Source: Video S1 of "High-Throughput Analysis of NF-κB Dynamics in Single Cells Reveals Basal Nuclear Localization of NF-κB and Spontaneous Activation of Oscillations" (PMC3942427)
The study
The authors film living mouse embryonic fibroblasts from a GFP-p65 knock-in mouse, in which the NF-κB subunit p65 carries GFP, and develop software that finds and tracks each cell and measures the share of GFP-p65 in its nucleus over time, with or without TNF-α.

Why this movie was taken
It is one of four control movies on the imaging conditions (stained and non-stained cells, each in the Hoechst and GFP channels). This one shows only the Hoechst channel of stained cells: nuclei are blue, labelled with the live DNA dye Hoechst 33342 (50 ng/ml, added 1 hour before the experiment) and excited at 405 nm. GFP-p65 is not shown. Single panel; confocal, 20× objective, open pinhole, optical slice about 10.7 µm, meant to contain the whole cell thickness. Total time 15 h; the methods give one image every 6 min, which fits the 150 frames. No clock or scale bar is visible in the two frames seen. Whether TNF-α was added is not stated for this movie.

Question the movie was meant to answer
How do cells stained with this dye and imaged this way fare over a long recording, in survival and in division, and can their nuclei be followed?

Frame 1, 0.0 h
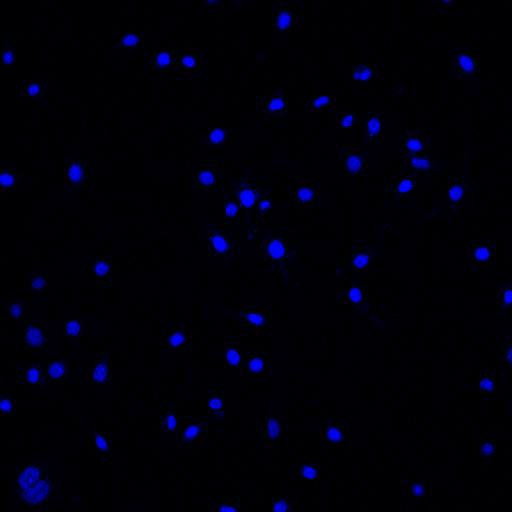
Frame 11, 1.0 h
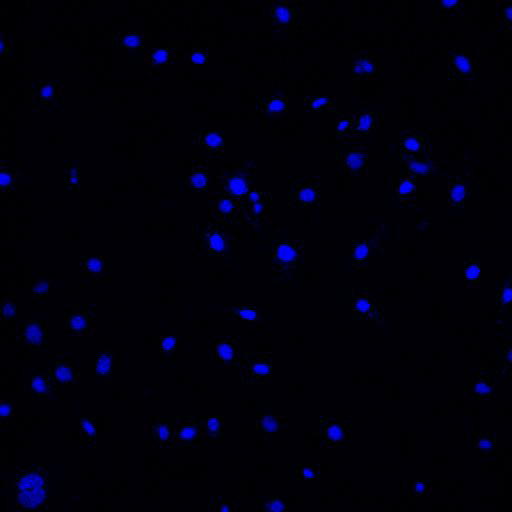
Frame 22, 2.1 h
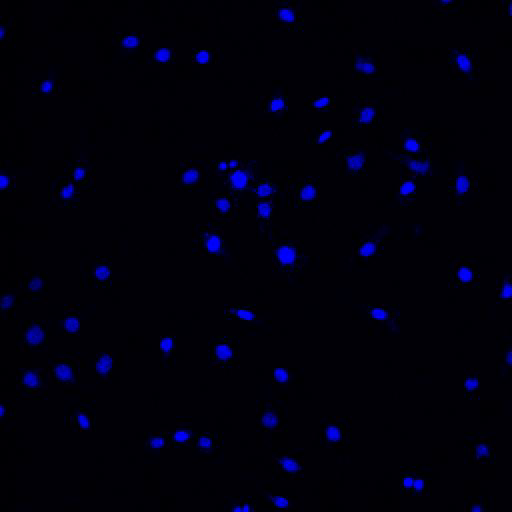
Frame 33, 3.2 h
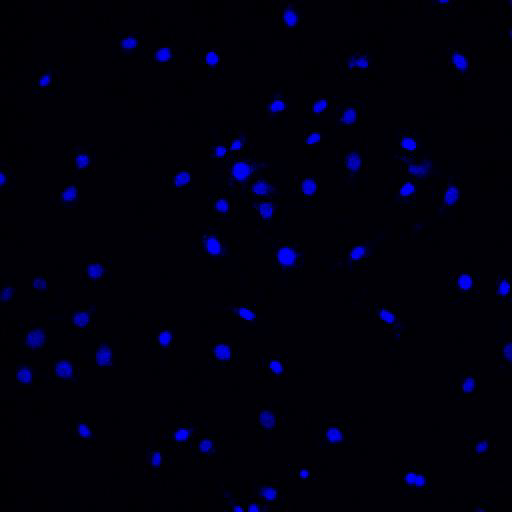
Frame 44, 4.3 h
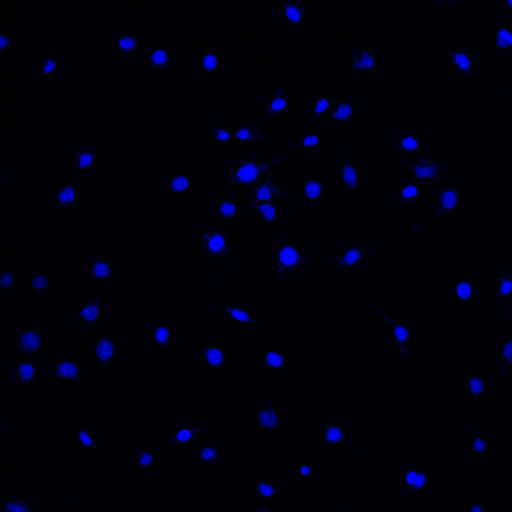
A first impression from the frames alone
Divisions cluster in the first two hours and then almost stop, as if cells already committed to mitosis finished while later entry was blocked. Seen: at least three divisions finish by about 1.9 h, then only one clear mitosis (8.2 to 8.8 h) occurs among about sixty nuclei. The companion unstained field shows at least six divisions between 2 and 15 h. Condensation to separation takes only about 30 to 40 minutes in the late division, so mitosis itself is not obviously slowed. Established: agents acting at the G2 checkpoint let cells already in late G2 or M finish while later cells stop. Inference: the timing fits a delay in G2 or earlier that began near dye addition, one hour before imaging, rather than a mitotic arrest. Numbers are small, with one field per condition.

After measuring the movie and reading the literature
Stained cells rarely divided after two hours
In one filmed field of dye-stained mouse cells, five of six clear divisions finished in the first two hours, whereas in the unstained field ten of eleven came later; a second stained field did not show the early burst, so an effect of the dye is likely but not shown.

Two tests that the claim needs cannot be run: replicate stained and unstained fields, and a cell-cycle marker or stained cells spared violet light. The one partial replicate went against the early-burst pattern. I therefore keep the observation and leave its cause open.

The movie is a control for imaging harm. In its field, five of six clear divisions finish within 1.9 hours; the sixth is at 8.6 hours. Each was followed as condensed chromatin in Hoechst and as rounding, then two daughters, in the GFP movie of the same cells. An even spread would give this with probability 0.0002. To look for missed divisions I viewed all sixteen new interior nucleus tracks after frame 22: none is a clear new division and one is ambiguous, most likely a death.

In the unstained field one of eleven divisions is early and ten are late. Timing differs between the fields (p=0.005, or 0.013 with the ambiguous event), and the late rate is lower in the stained one (p=0.001-0.013, or 0.004-0.039). The early excess alone is not significant (p=0.07-0.22), and total divisions differ only weakly (p=0.04-0.17). None of these values includes dish-to-dish variation.

A second stained field, treated with TNF (Video S5; Figure 2 supports that it is stained), shows two clear late divisions and no clear early one. Overlays hide many cells, so this is a minimum count, but it does not repeat the burst. Pooling it weakens the timing contrast to p=0.04.

Mitosis looked normal in length in the one late stained division measured, about 30 minutes. One further cell stayed rounded about seven hours and re-spread undivided with a multilobed nucleus. Nuclei enlarge in stained cells, but similarly in unstained ones, so this gives no support for G2.

The likeliest cause is dye, alone or with light, holding back later mitotic entry (about 55%). That it acts in S/G2 is a guess (about 30%). Single-field chance and low serum remain serious rivals.

The paper reports equal death and unchanged mitosis duration; no division count appears in the passages, Table S1 or Figures 1, 2, 6 and S1 that I opened. The nearest paper opened, on SiR-Hoechst, reports this pattern with hundreds of cells and markers; Hoechst 33342 at 57 nM represses proliferation. What is left as new is a small caution about this control.

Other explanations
1) Chance or difference between single fields/dishes (density 60 against 40, related cells, batch): about 30%. For: one full field per condition; S5 differs. Against: p=0.005, though this ignores dish variance.
2) Low serum (0.1% FCS from 6 h before) making divisions tail off: about 10% as main cause. For: known to lower division. Against: unstained cells, presumably treated alike, kept dividing.
3) Light alone: about 2%. Against: unstained field divided 10 times after 2 h; assumes the same laser settings.
4) Mitotic arrest: about 1% as main cause. For: one cell rounded about 7 h. Against: condensed nuclei do not accumulate.
5) Missed late divisions: about 2%. Against: 16 late interior births examined, no clear new division, one ambiguous.
6) Unstated TNF treatment differing between S1/S2 and S3/S4: cannot be excluded; included in rival 1.

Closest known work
PMC5962532 (opened), nearest: SiR-Hoechst lowers mitotic entry by over 40%, mostly after 4 h or more because G2 cells proceed, with mitosis duration unchanged. Same: early divisions spared, fewer later, normal mitosis. Differs: other dye, human cells, far-red light, cell-cycle and DNA-damage markers, hundreds of cells.
PMC11468280 (opened): Hoechst 33342 represses proliferation from 57 nM; 50 ng/ml is about 80-90 nM (established molecular weights). Differs: other cells, multi-day counts, no mitotic timing.
PMC4916289 (abstract only): no significant effect at 0.5 ug/ml on rat stem cells; counts against.
PMC10620154, PMC12738901 (abstracts only): light affects mitotic timing.
Left as new: only that this control's own recordings show the pattern in one stained field, and that a check of death and mitosis duration would not reveal it.

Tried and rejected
Nuclear enlargement as a G2 sign: 42 of 43 long Hoechst tracks enlarge (median 1.59-fold; integrated intensity 1.41-fold), but dark-nucleus area in GFP rises 1.26-fold unstained (p=0.004) and 1.22-fold stained (p=0.14): not stain-specific. Daughter tracks are too few and dye uptake confounds DNA content. Automatic counting of dark nuclei overcounted. S5 as a full replicate: only a minimum count was possible, because overlays dominate detection; it went against the early-burst pattern. Comparing S5's late rate with S4 (2 against 10; p=0.014-0.039 for assumed 45 or 35 cells) is not used as support, because the S5 count is a minimum.

